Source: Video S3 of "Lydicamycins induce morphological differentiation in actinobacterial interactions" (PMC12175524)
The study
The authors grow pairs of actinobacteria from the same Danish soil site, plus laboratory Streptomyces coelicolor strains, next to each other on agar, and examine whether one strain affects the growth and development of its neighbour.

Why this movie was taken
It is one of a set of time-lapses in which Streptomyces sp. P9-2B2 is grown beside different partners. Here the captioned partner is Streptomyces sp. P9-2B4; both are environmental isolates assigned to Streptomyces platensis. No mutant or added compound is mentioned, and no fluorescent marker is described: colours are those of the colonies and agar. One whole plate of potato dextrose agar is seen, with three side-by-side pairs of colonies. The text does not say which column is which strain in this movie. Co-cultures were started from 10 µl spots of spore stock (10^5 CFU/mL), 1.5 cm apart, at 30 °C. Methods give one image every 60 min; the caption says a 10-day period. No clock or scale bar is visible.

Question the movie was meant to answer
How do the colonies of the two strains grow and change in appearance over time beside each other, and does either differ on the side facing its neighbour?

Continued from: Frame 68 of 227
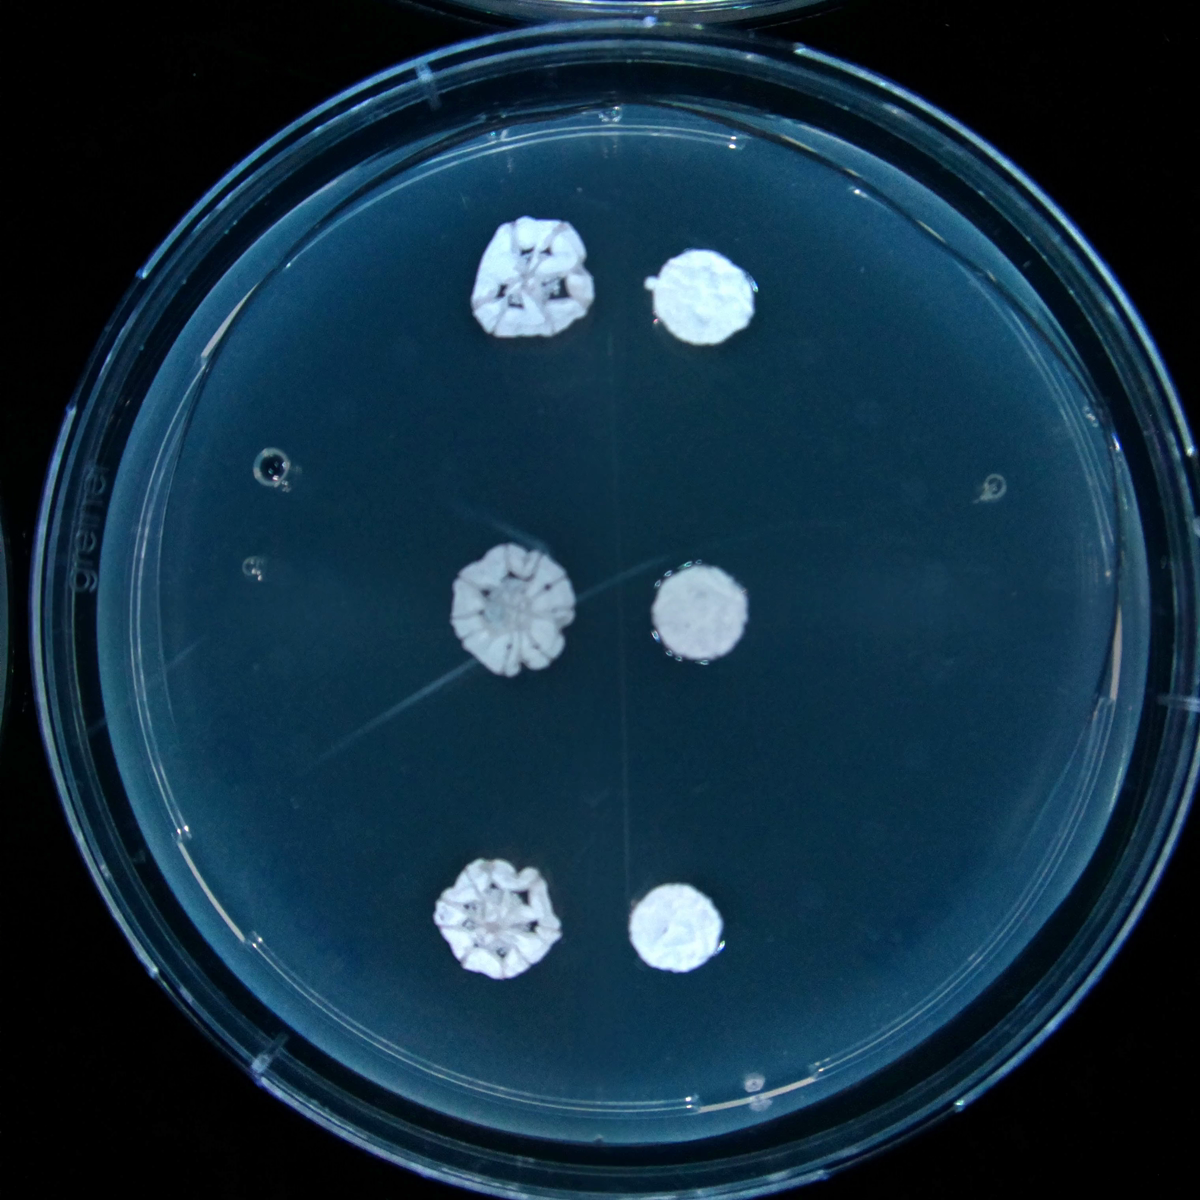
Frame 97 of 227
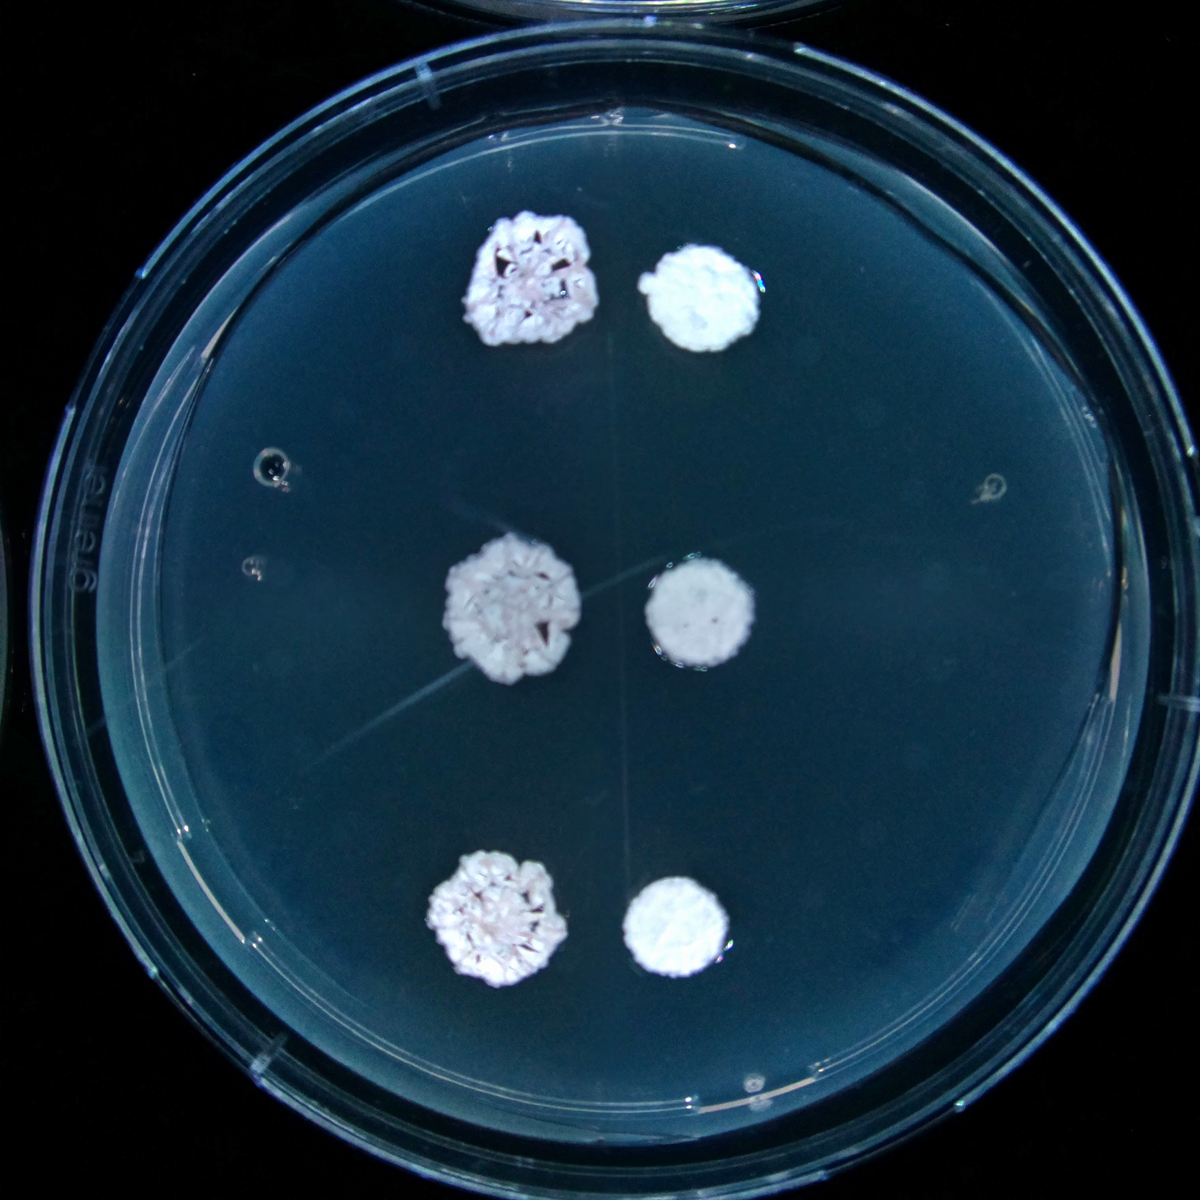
Both strains keep expanding slowly after raising aerial hyphae, so development has not ended vegetative growth. Over about 29 h the left-column colonies widen by roughly a tenth and the right-column ones by slightly more in proportion.

The left strain's mat also goes on buckling: broad lobes break into finer folds with a knobbly rim, probably because anchored mycelium keeps gaining mass or drying unevenly. By about 90 h a new dark wedge opens in the middle colony and fresh windows open in the upper one, which fits tearing or lifting, while some windows in the lower colony narrow or change shape. From about 85 h the left creases redden faster than the surfaces around them, and all three colonies end faintly pinkish-grey, perhaps from early spore pigment or a coloured metabolite. The right colonies warm much less and stay white, which argues against a camera colour shift alone.

The right colonies remain compact, show no clear spore darkening and keep their marginal beads. Margins advance on both facing and outer sides, and new windows open on several sides of the left colonies, so a neighbour effect remains unproven.

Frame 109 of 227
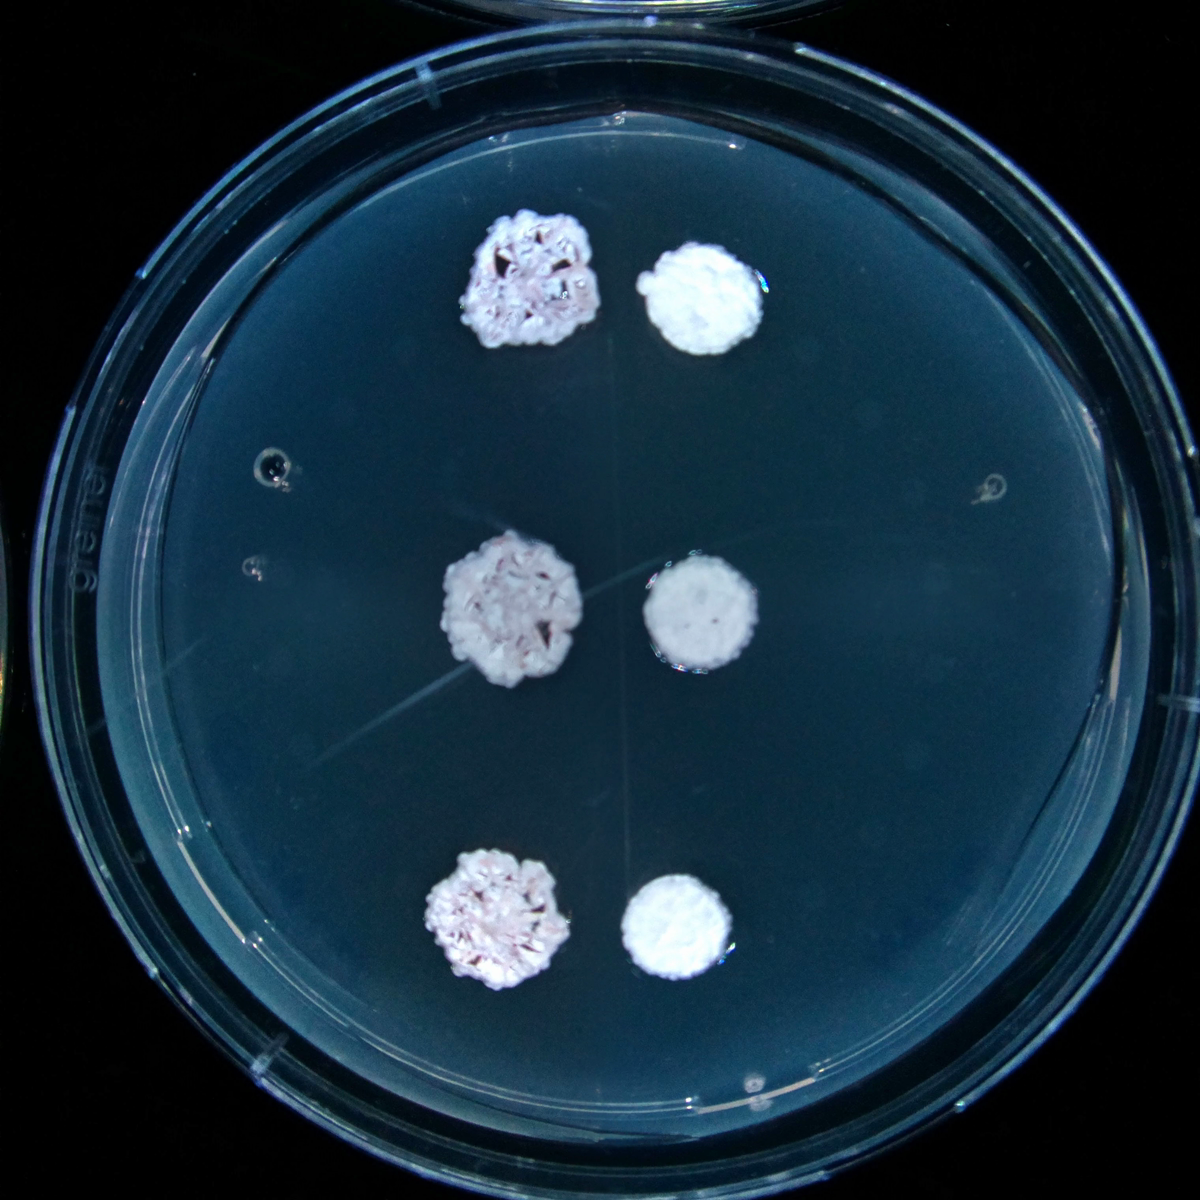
Both strains keep spreading slowly, so vegetative hyphae at the margins are probably still drawing enough nutrient from the agar to extend while older mycelium carries aerial growth. Over about 12 h the left colonies widen by around 3% and the right ones by 4-5%, so the right strain has become the faster spreader; its rims become slightly more scalloped.

The left strain's pinkish tint strengthens gradually, most clearly as reddish-brown flecks in the creases and dark windows. Because this colour sits in folds and openings rather than evenly over the aerial surface, it fits a pigment in the exposed substrate mycelium, or a metabolite collecting there, better than my earlier suggestion of spore pigment; shading could exaggerate it. The agar around the left colonies also begins to darken slightly more than agar farther out. P9-2B2 grown alone in the study's monoculture movie spreads a brown halo into the medium, so the same diffusible pigment is probably leaving these colonies. The right colonies stay white with marginal beads, so they show no spore darkening, though colourless or pale spores may already be present.

The left strain's colour is not confined to the facing side, and facing and outer margins advance by similarly small amounts, so the gap narrows without visible inhibition.

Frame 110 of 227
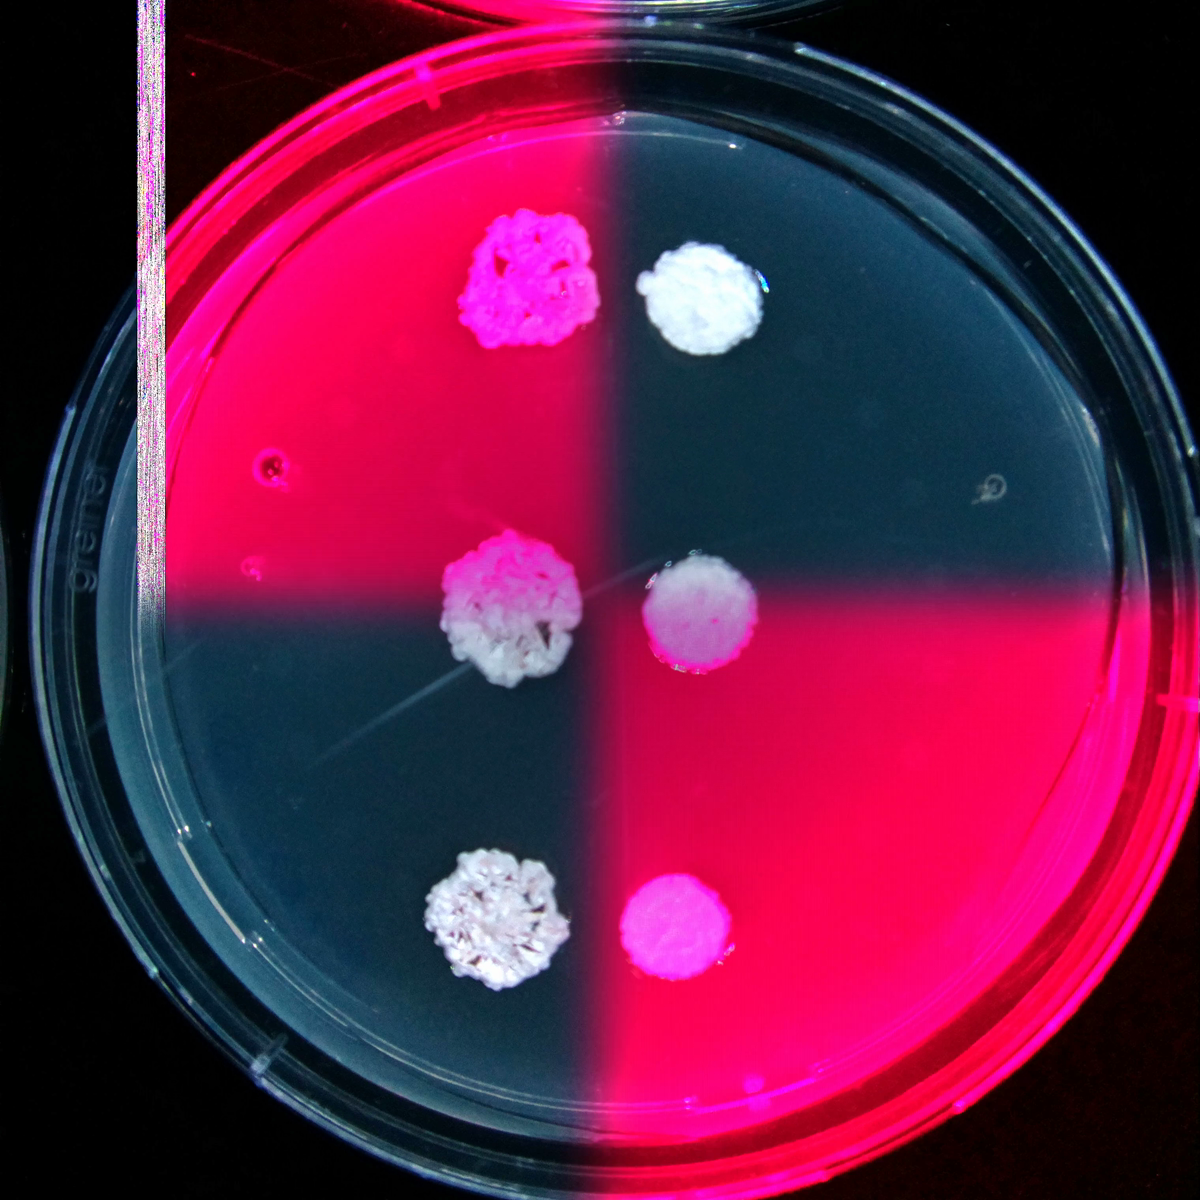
Neither strain visibly grows or develops in this hour: all six colonies keep the same outlines, folds and facing gaps, and the right-column colonies keep their marginal beads. The sudden magenta is a camera fault, not a secreted pigment or a pH change. It fills two opposite quadrants with straight borders, cuts across both middle colonies and tints the plastic rim as well as the agar. A diffusing metabolite would instead spread outward from the mycelium over many hours and stay within colonies and medium.

Pigmentation therefore cannot be judged in the affected colonies. The unaffected lower-left colony keeps its brownish creases and the same overall tint as an hour ago, so its pigment is unchanged, as expected for a colour that has been building over a day. Colour concentrated in the folds remains the best evidence for pigment in the left strain.

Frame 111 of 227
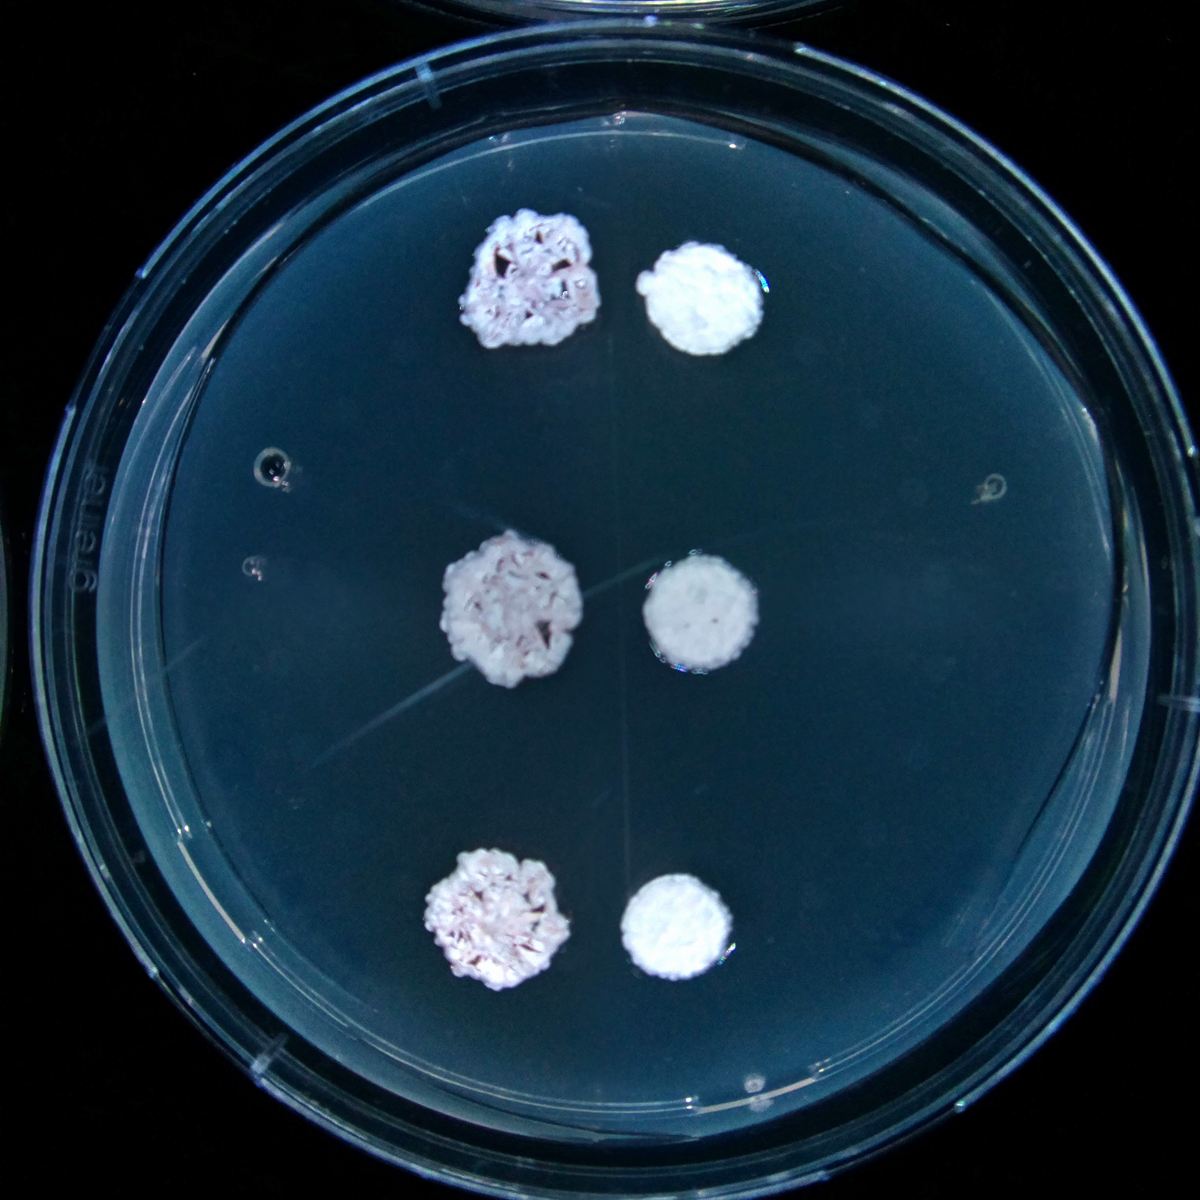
Neither strain visibly grows or develops in this hour. All six colonies keep their outlines, folds and facing gaps, as expected for margins that had been advancing only 3-5% in half a day. The false colour vanishes completely, leaving no stain in the agar or mycelium, which confirms it was a camera fault rather than a secreted pigment.

The left strain again shows brownish-pink creases and windows in all three colonies, and the lower colony, which the fault spared, keeps the same tint throughout, so the pigment persisted unchanged.

The right strain stays white with marginal beads, but its middle colony carries a couple of tiny dark specks. They have sat in the same places for about a day without spreading. They could be pits, droplets or the first dark, moist spore patches known in *S. platensis*; their lasting or spreading would help decide. They do not line the facing edge, so they give no evidence of a neighbour effect.

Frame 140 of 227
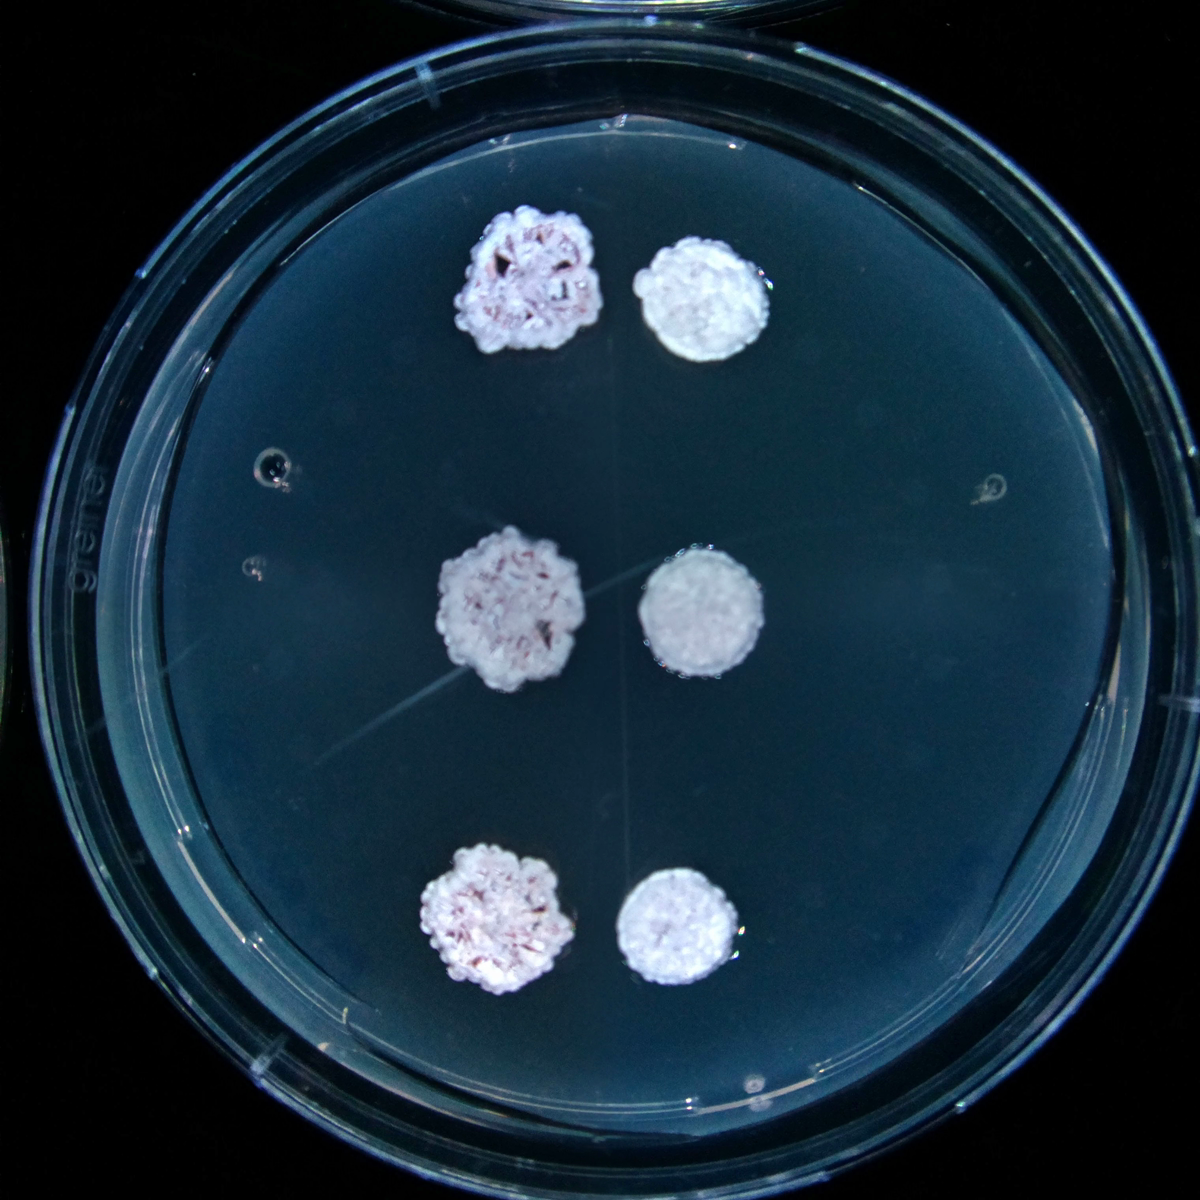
The right-column strain is probably entering visible spore maturation. From about 117 h its white surfaces turn light grey and mottled in all three colonies together, reaching about half of their dimming near 133 h. The greying begins across the whole disc rather than spreading from the centre, and a paler rim is only starting to separate from it. In *S. platensis* and many other streptomycetes, maturing spore chains acquire grey pigment. Thinning or collapse of the aerial layer could also dull it, but a simple exposure change is less likely because the left colonies do not dim alongside.

The dark specks in the middle colony fade rather than spread, weakening the idea that they were moist spore patches. Marginal beads persist.

The left strain's reddish-brown creases deepen slightly and level off by about 135 h, while the agar around these colonies keeps darkening more than agar farther away, as a diffusing brown pigment would make it. Over 29 h the right colonies widen by roughly 9-11% and the left by 5-7%. In all three pairs the left strain's facing margins now advance only about half as far as its outer ones, the first sign of restraint toward the partner. The right strain shows no regular bias yet, and greying and pigment span both sides.

